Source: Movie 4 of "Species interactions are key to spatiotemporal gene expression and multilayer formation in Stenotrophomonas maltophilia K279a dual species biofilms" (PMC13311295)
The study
The authors grow biofilms of the opportunistic pathogen S. maltophilia alone or with Pseudomonas aeruginosa or Staphylococcus aureus, image them live by lattice light sheet microscopy, measure biofilm volume and cell density by height, and follow gene expression with fluorescent reporters.

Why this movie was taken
After filming each species alone, they filmed S. maltophilia K279a with one partner at a time. Left column: K279a + S. aureus SH1000. Right column: K279a + P. aeruginosa PAO1. K279a carries chromosomal tdTomato (red). Both partners express sfGFP (green), SH1000 from a plasmid and PAO1 from the chromosome. The colours mark species, not gene activity; overlaid red and green look yellow. Rows, top to bottom: view from above, tilted 3D view, side view. Biofilms grew in 8-well slides, static, 10% LB, 37°C. Clock 0.0 to 24.0 h; scale bar 40 µm in the top views.

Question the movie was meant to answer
How do the amount and the position of each species, across the surface and with height, change over 24 h, and does this depend on the partner?

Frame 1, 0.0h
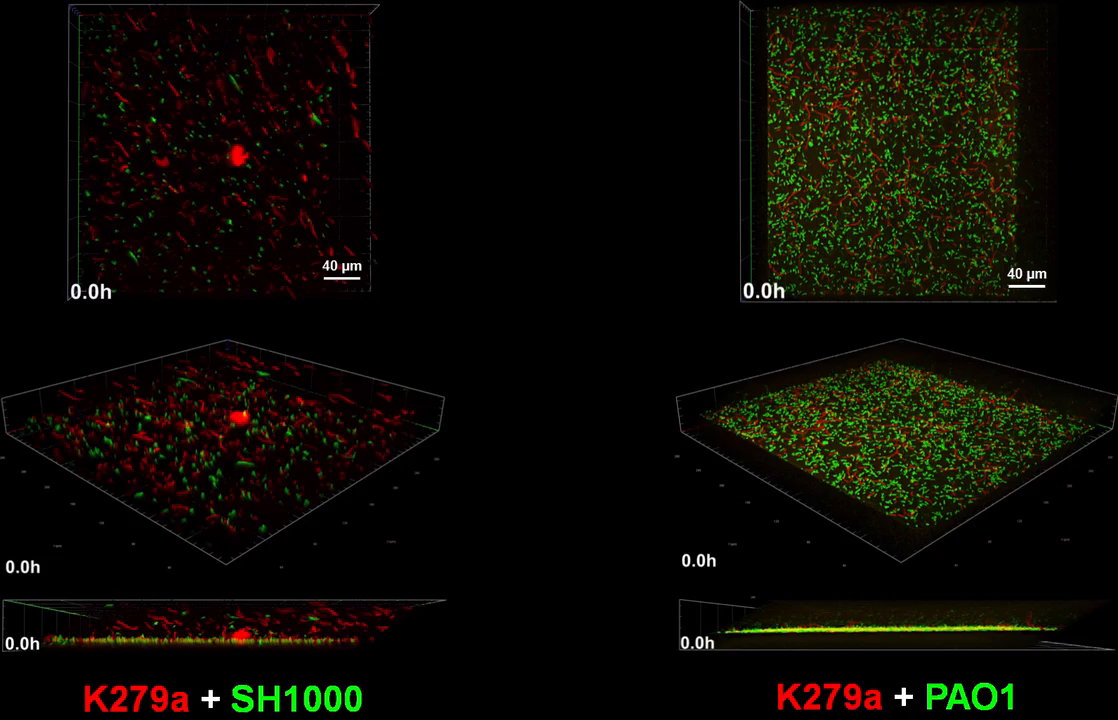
Two bacterial species are starting to share a glass-bottomed well, where attached cells can divide, secrete matrix and build a biofilm in dilute medium without flow. S. maltophilia K279a, a flagellated rod marked by tdTomato, meets either S. aureus SH1000, a non-motile coccus, or P. aeruginosa PAO1, a motile rod that, in other work, attaches readily and secretes antimicrobial compounds; both partners carry sfGFP. The experiment asks whether the partner determines how much K279a grows and at what height it settles. Because the labels mark species, signal reports abundance and position, not gene activity.

Both communities are at the attachment stage, but they start differently. With SH1000, colonisation is sparse: small staphylococcal spots lie mostly at the base, while many K279a cells are still suspended above it. Their streaks, typically 10–30 µm and far longer than a single rod, tend to point the same way, and the few SH1000 streaks lie along a similar direction. A shared drift of the liquid during the scan therefore probably explains much of the streaking, although some K279a may also be swimming. One K279a clump, about 20 µm across, is probably an aggregate carried over from the inoculum. With PAO1, a crowded layer already covers the base, thin in side view, with PAO1 outnumbering the K279a interspersed within it. This unequal start, from inoculum or faster attachment, must be considered when comparing later growth.

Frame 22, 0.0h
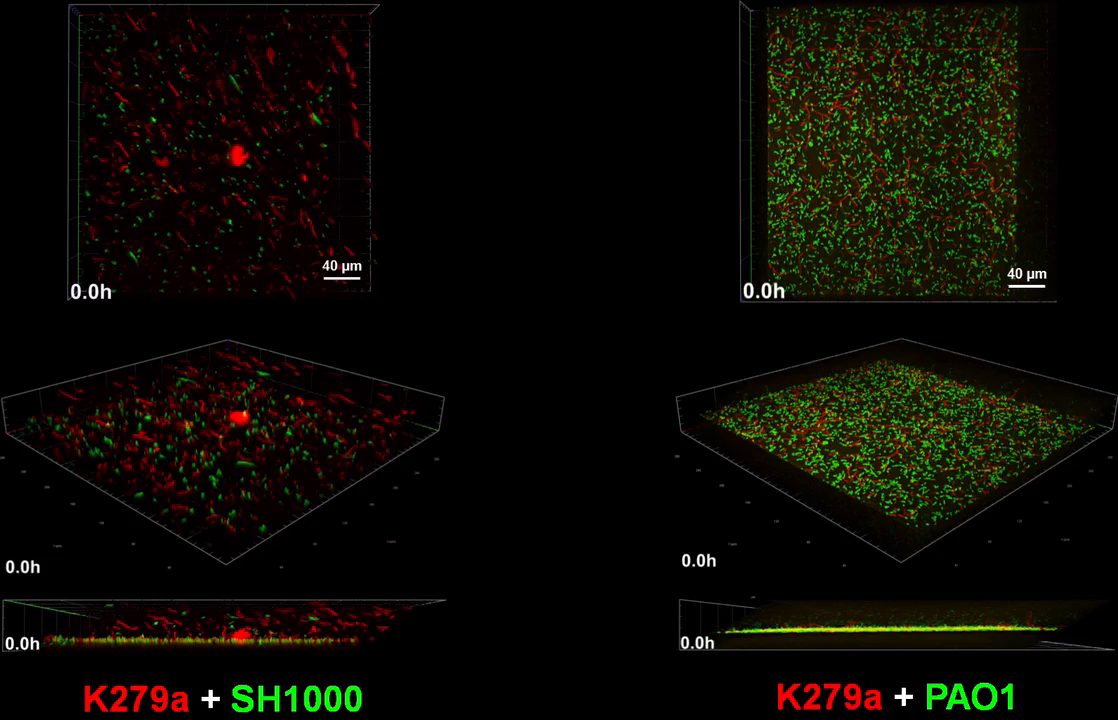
Neither community has changed: the clock still reads 0.0 h, and the same cells sit in the same places, so this is the same time point held on screen. It says nothing yet about growth, attachment or competition.

One detail of the starting state is worth adding. Beside PAO1, whose cells are short, separate rods, much of K279a appears as curved threads 10 µm or more long, lying in the plane of the basal layer. A single S. maltophilia rod is only a micrometre or two long, so these are probably either chains or filaments of undivided cells, or the paths of cells swimming close to the glass during the scan, where flagellated bacteria are known to curve. If they are filaments or chains, they should stay put and lengthen or break up at later time points; if they are swimming paths, they should be replaced by a new pattern.

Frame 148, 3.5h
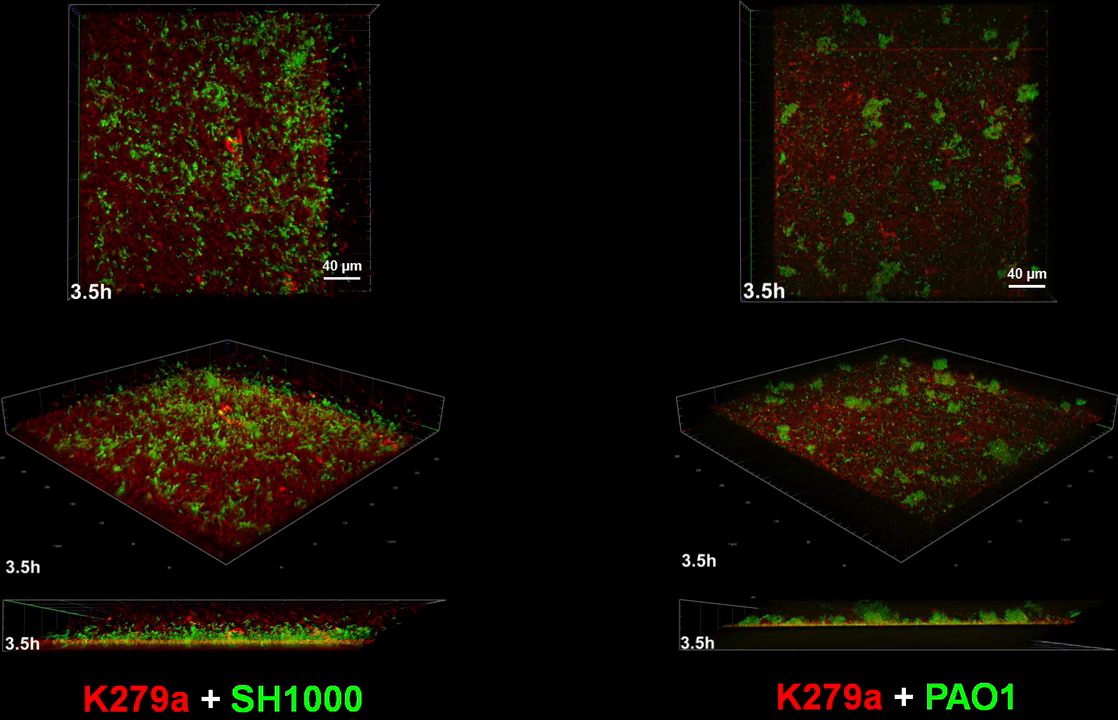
Both communities are becoming layered, with K279a spreading across the base and each partner building above it. With SH1000, K279a cover on the glass rises from roughly a sixth to nearly all of the surface by 1.0 h, too fast for division alone, so suspended cells probably came down and attached. Its large clump halves by 1.5 h and is nearly gone by 2.5 h, perhaps shedding cells. SH1000 thickens into a layer above the carpet from 1.5 h. Being non-motile, it probably settled onto K279a, was lifted by growth beneath it, or both. From 2.0 h almost none of its fine pattern survives from one half-hour to the next, so its cells are now loosely held. SH1000 alone, in the study's monoculture film, keeps its pattern far better.

With PAO1, both species first add cells to the glass by 0.5 h. Some K279a threads are then still in place, which favours attached filaments or chains over swimming paths; they later merge into an expanding K279a carpet. PAO1 signal at the base falls by more than half between 0.5 and 1.5 h, through detachment, displacement or dimmer sfGFP. Between 2.0 and 2.5 h, PAO1 clumps of roughly 10–30 µm appear on top, and more follow by 3.5 h. Growth from single cells could hardly produce them so quickly, so settling aggregates or gathering motile cells are likelier.

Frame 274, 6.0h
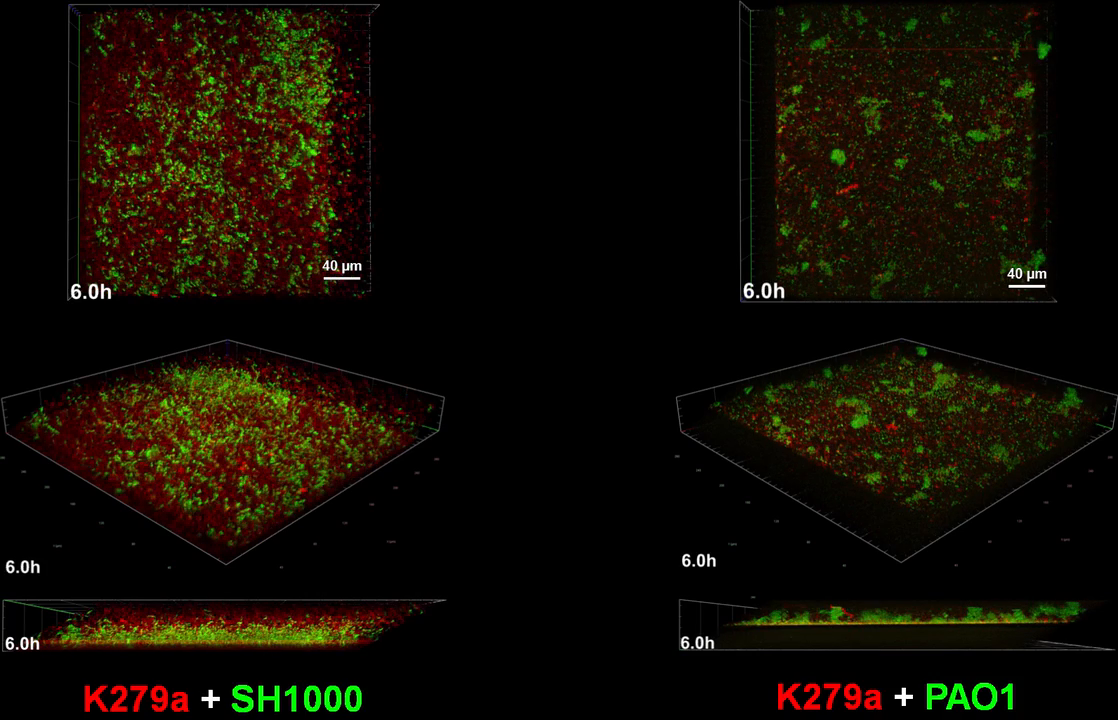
The two communities now differ in how firmly the partner is held and how K279a fares. With SH1000, K279a populates the space above the staphylococcal layer as well as the carpet beneath it: the side view shows a thickening K279a haze on top by 5.0–6.0 h. These are probably swimming or loosely held cells, perhaps daughters leaving the carpet. SH1000 clusters rearrange at each time point, thinning by 5.0 h and becoming dense in one corner by 6.0 h. SH1000 alone settles into a far more stable, nearly closed layer over these hours in the study's monoculture film, so the loosening goes with K279a. Currents or swimming K279a could shift weakly anchored clusters; in other work, motile PAO1 carries S. aureus along (PMC9849799). The last of the large K279a clump is gone by 4.0 h.

With PAO1, several clumps stay in place, suggesting firm attachment. A round one about 15 µm across appears fully formed at 6.0 h, as expected if aggregates settle from the liquid. Seen from above, K279a's carpet continues to fade until about 6.0 h, while its line at the glass persists in side view. K279a alone loses more than half of its early carpet signal between 1.5 and 3.0 h, so release of cells or dimmer tdTomato could explain the fade without displacement or killing by PAO1. One elongated K279a aggregate, about 20 µm long, appears at 6.0 h at clump height, so it probably arrived from the liquid.

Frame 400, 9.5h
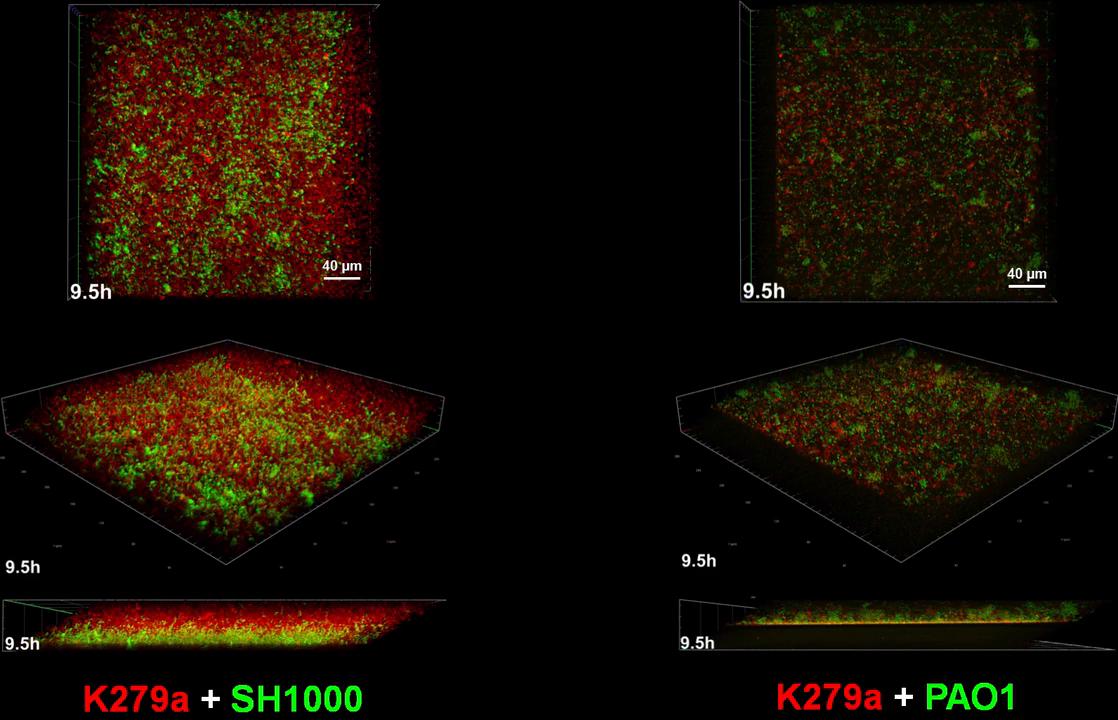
K279a is taking over the upper part of the SH1000 community. Its haze becomes a dense band from 7.5 h, and by 9.0–9.5 h it reaches the top of the imaged volume, above an SH1000-rich layer that stays near the base and is at its thickest at about 7.5–9.0 h. Growth and upward release of daughter cells probably both contribute. S. maltophilia depends largely on oxygen, which enters a static well from above, whereas S. aureus can also ferment, so an oxygen gradient could favour this order. SH1000's surface pattern still reshuffles between time points, suggesting its clusters remain weakly anchored. K279a's fine pattern is also replaced every half-hour, so much of the band is probably swimming or loosely held cells rather than fixed biofilm.

With PAO1, several clumps hold position but shrink and fade from 7.5 h, leaving mostly small spots and a few faint clumps by 9.5 h. PAO1 signal above the glass hardly falls meanwhile, so clumps are probably loosening into scattered cells rather than disappearing from the community. K279a's elongated aggregate is already gone by 6.5 h, so it was drifting or barely held. K279a recovers modestly among PAO1, both at the glass and in the space above. Its pattern is largely retained from one half-hour to the next, so these cells are well attached, and the earlier fade was not wholesale elimination.

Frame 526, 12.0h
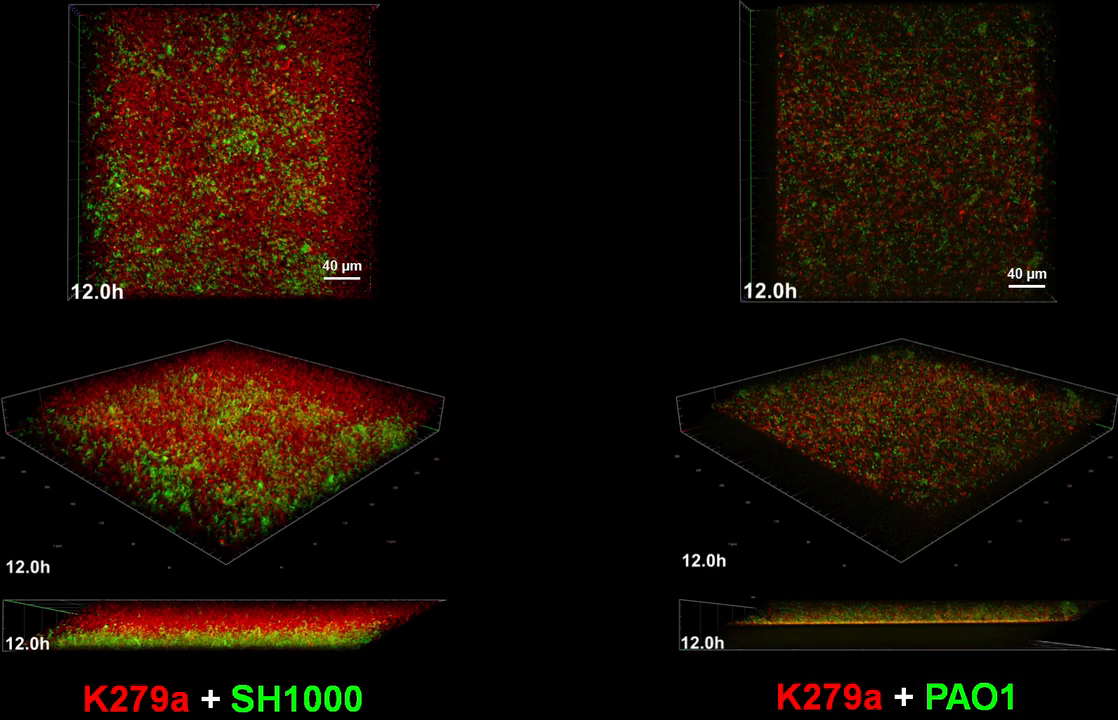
K279a consolidates its hold on the upper SH1000 community, while SH1000 is squeezed into a shallower lower layer. In side view, the K279a band becomes denser and more continuous up to the top of the imaged volume, so its true upper limit may lie beyond it. Between 9.5 and 10.5 h SH1000 loses nearly half its signal from the upper part of its layer, while its signal at the glass holds. Settling, or detachment of the highest clusters, fits this better than wholesale killing. K279a's early carpet is no longer distinct, but its signal at the base has barely changed, so cells probably remain under SH1000. That would match the K279a–SH1000–K279a sandwich reported for these strains (PMC10714729). Continued growth with better access to oxygen and room above probably sustains the band. SH1000's patches still change between time points, showing that K279a has not locked them in place.

With PAO1, the remaining clumps mostly fade by 12.0 h, leaving small, intermingled spots of both species. PAO1 signal above the glass stays level as the clumps go, so their cells have probably spread out rather than left. K279a increases slowly, both at the glass and in the mixed haze above it. It persists here but builds no comparable dense upper band, so its expansion differs strongly with the partner.

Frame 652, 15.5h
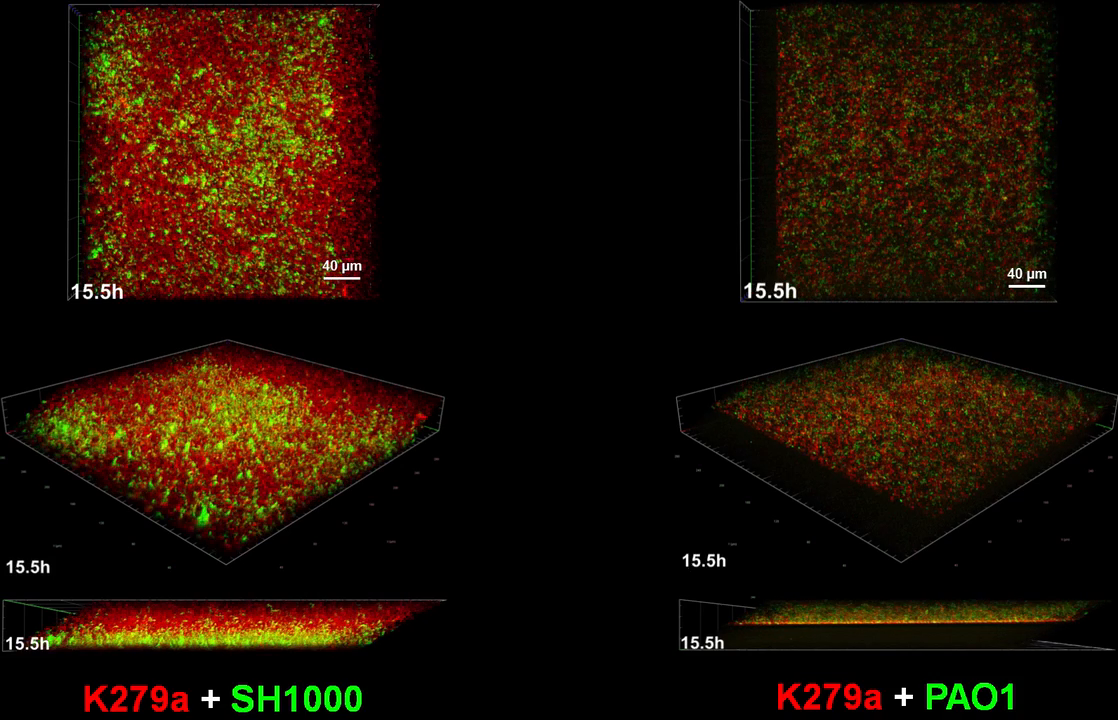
K279a's band above SH1000 dips briefly and recovers, while both species gain lower down. At 14.0–14.5 h the upper band loses nearly a fifth of its signal, and by 15.5 h it is back to its earlier strength. A short disturbance that redistributed loosely held cells would fit such a quick, reversible change better than nutrient exhaustion. K279a meanwhile rises near the base, among the cocci. SH1000 brightens sharply by 15.0 h, covering about half as much surface again as at 14.0 h, and small SH1000 spots scatter up into the band. A thinner K279a cover cannot explain this, because SH1000 stays bright after the band recovers. Growth, settling of clusters or more sfGFP per cell could each contribute. The species order holds. SH1000 still shifts across the surface, although a few dense patches near the edges remain broadly recognisable from 15.0 to 15.5 h.

With PAO1, the last faint clumps near the margins disappear, and the mixed community keeps growing slowly. K279a increases at the glass, and both species increase in the space above it, so the pair has not reached a steady state. PAO1's signal at the glass stays level, so its gain is in the cells above, which may be swimming or loosely held.

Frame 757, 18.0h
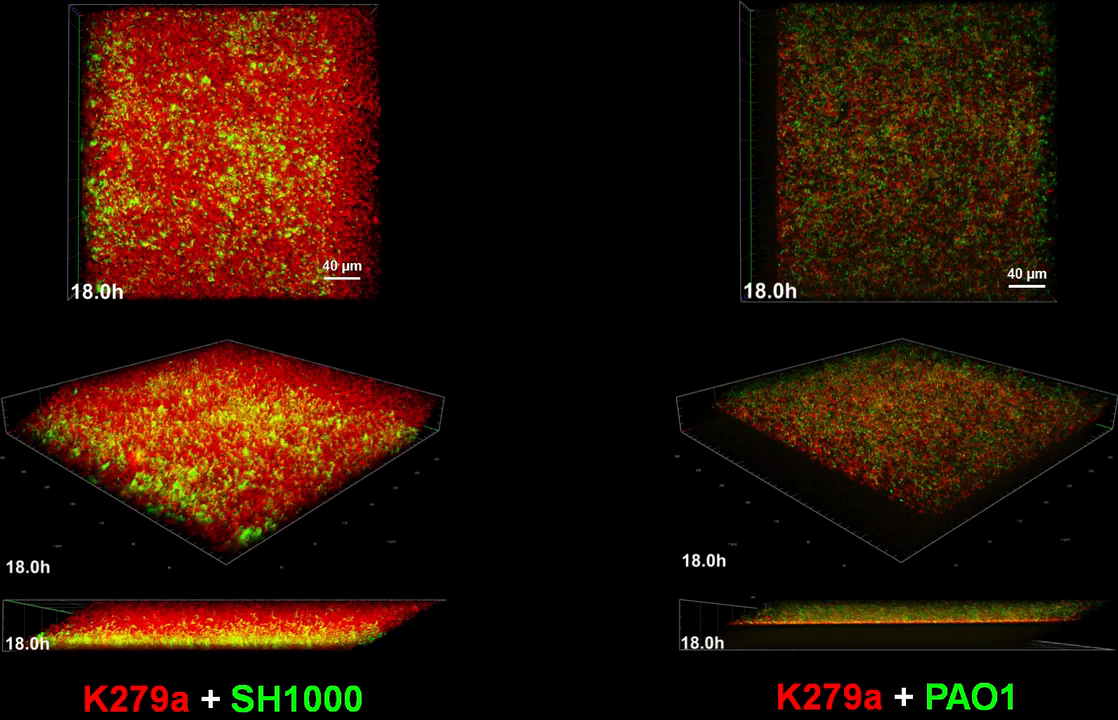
K279a expands strongly above and among SH1000. Its signal rises at every time point, by about 40% between 15.5 and 18.0 h, and by 18.0 h the band is bright and continuous to the top of the imaged volume. Growth, arrival of swimming cells from the liquid above, or brighter tdTomato per cell could each contribute. SH1000 keeps its basal position and much the same amount of signal, so K279a is adding to the community rather than replacing the cocci. The SH1000 layer overlaps more with K279a signal, suggesting that K279a is filling the spaces between staphylococcal clusters. K279a lying in front of them in projection would look similar. SH1000 clusters still regroup between time points, so denser K279a has not fixed them in place.

With PAO1, both species increase in a mixed haze above the glass, PAO1 most clearly from about 16.5 h, while K279a also strengthens at the glass. K279a's fine pattern is largely kept from one half-hour to the next, but PAO1's is now mostly replaced. K279a therefore appears to be the firmly attached partner, with PAO1 increasingly swimming or loosely held above it. Neither species forms clumps or a separate dense upper band.

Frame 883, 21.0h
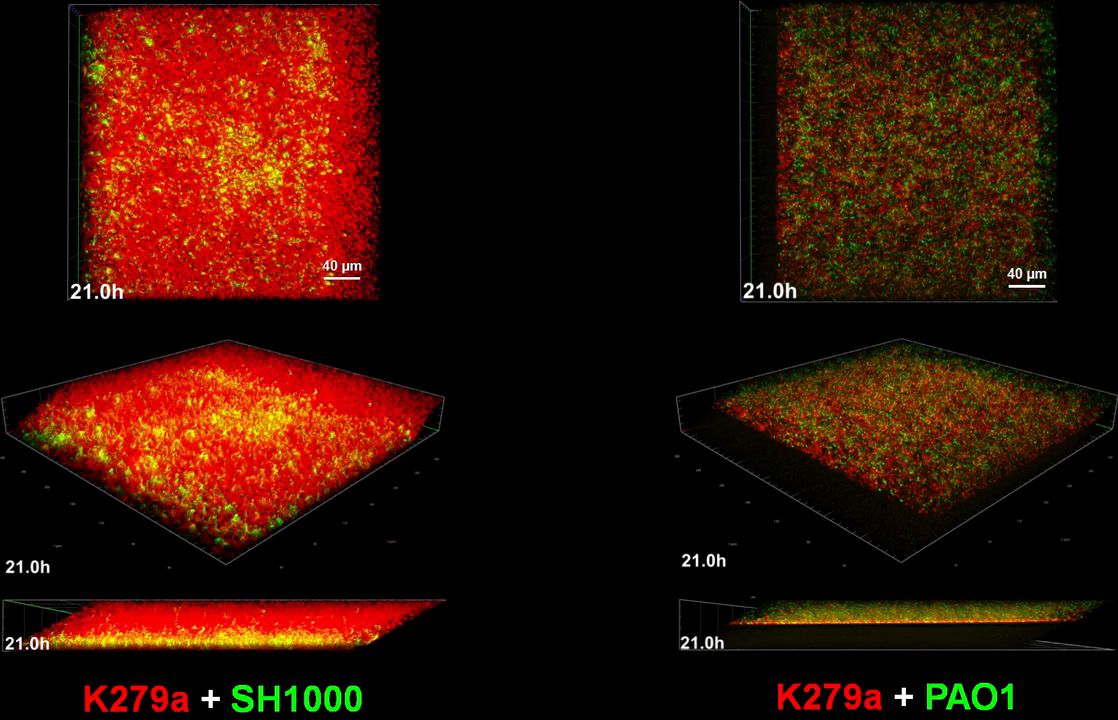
K279a continues to expand in the SH1000 community, filling the upper volume and the staphylococcal layer. Its signal rises steadily to 21.0 h, although the rate is slowing as the display nears its limit, so further gain is increasingly hard to judge. SH1000 thins from the top: its signal at mid-height falls by about 40%, while its signal at the glass is unchanged, leaving a thinner, patchier basal layer that overlaps almost everywhere with K279a. Continued K279a growth probably drives this, with cells packing around and over the cocci. SH1000's upper clusters may be settling, detaching or dying, and overlap in projection does not prove close mixing. One broad SH1000-rich region near the centre recurs through 18.0–21.0 h, but the cells within it are rearranged every half-hour, so K279a is not visibly locking the cocci in place.

With PAO1, both species keep increasing slowly, K279a at the glass and both in the mixed haze above. The glass is now richer in K279a than the space above it. This agrees with earlier work on these strains, in which K279a formed the bottom layer and PAO1 the upper one (PMC10714729). K279a still builds no dense upper band, and neither partner is visibly excluding the other.

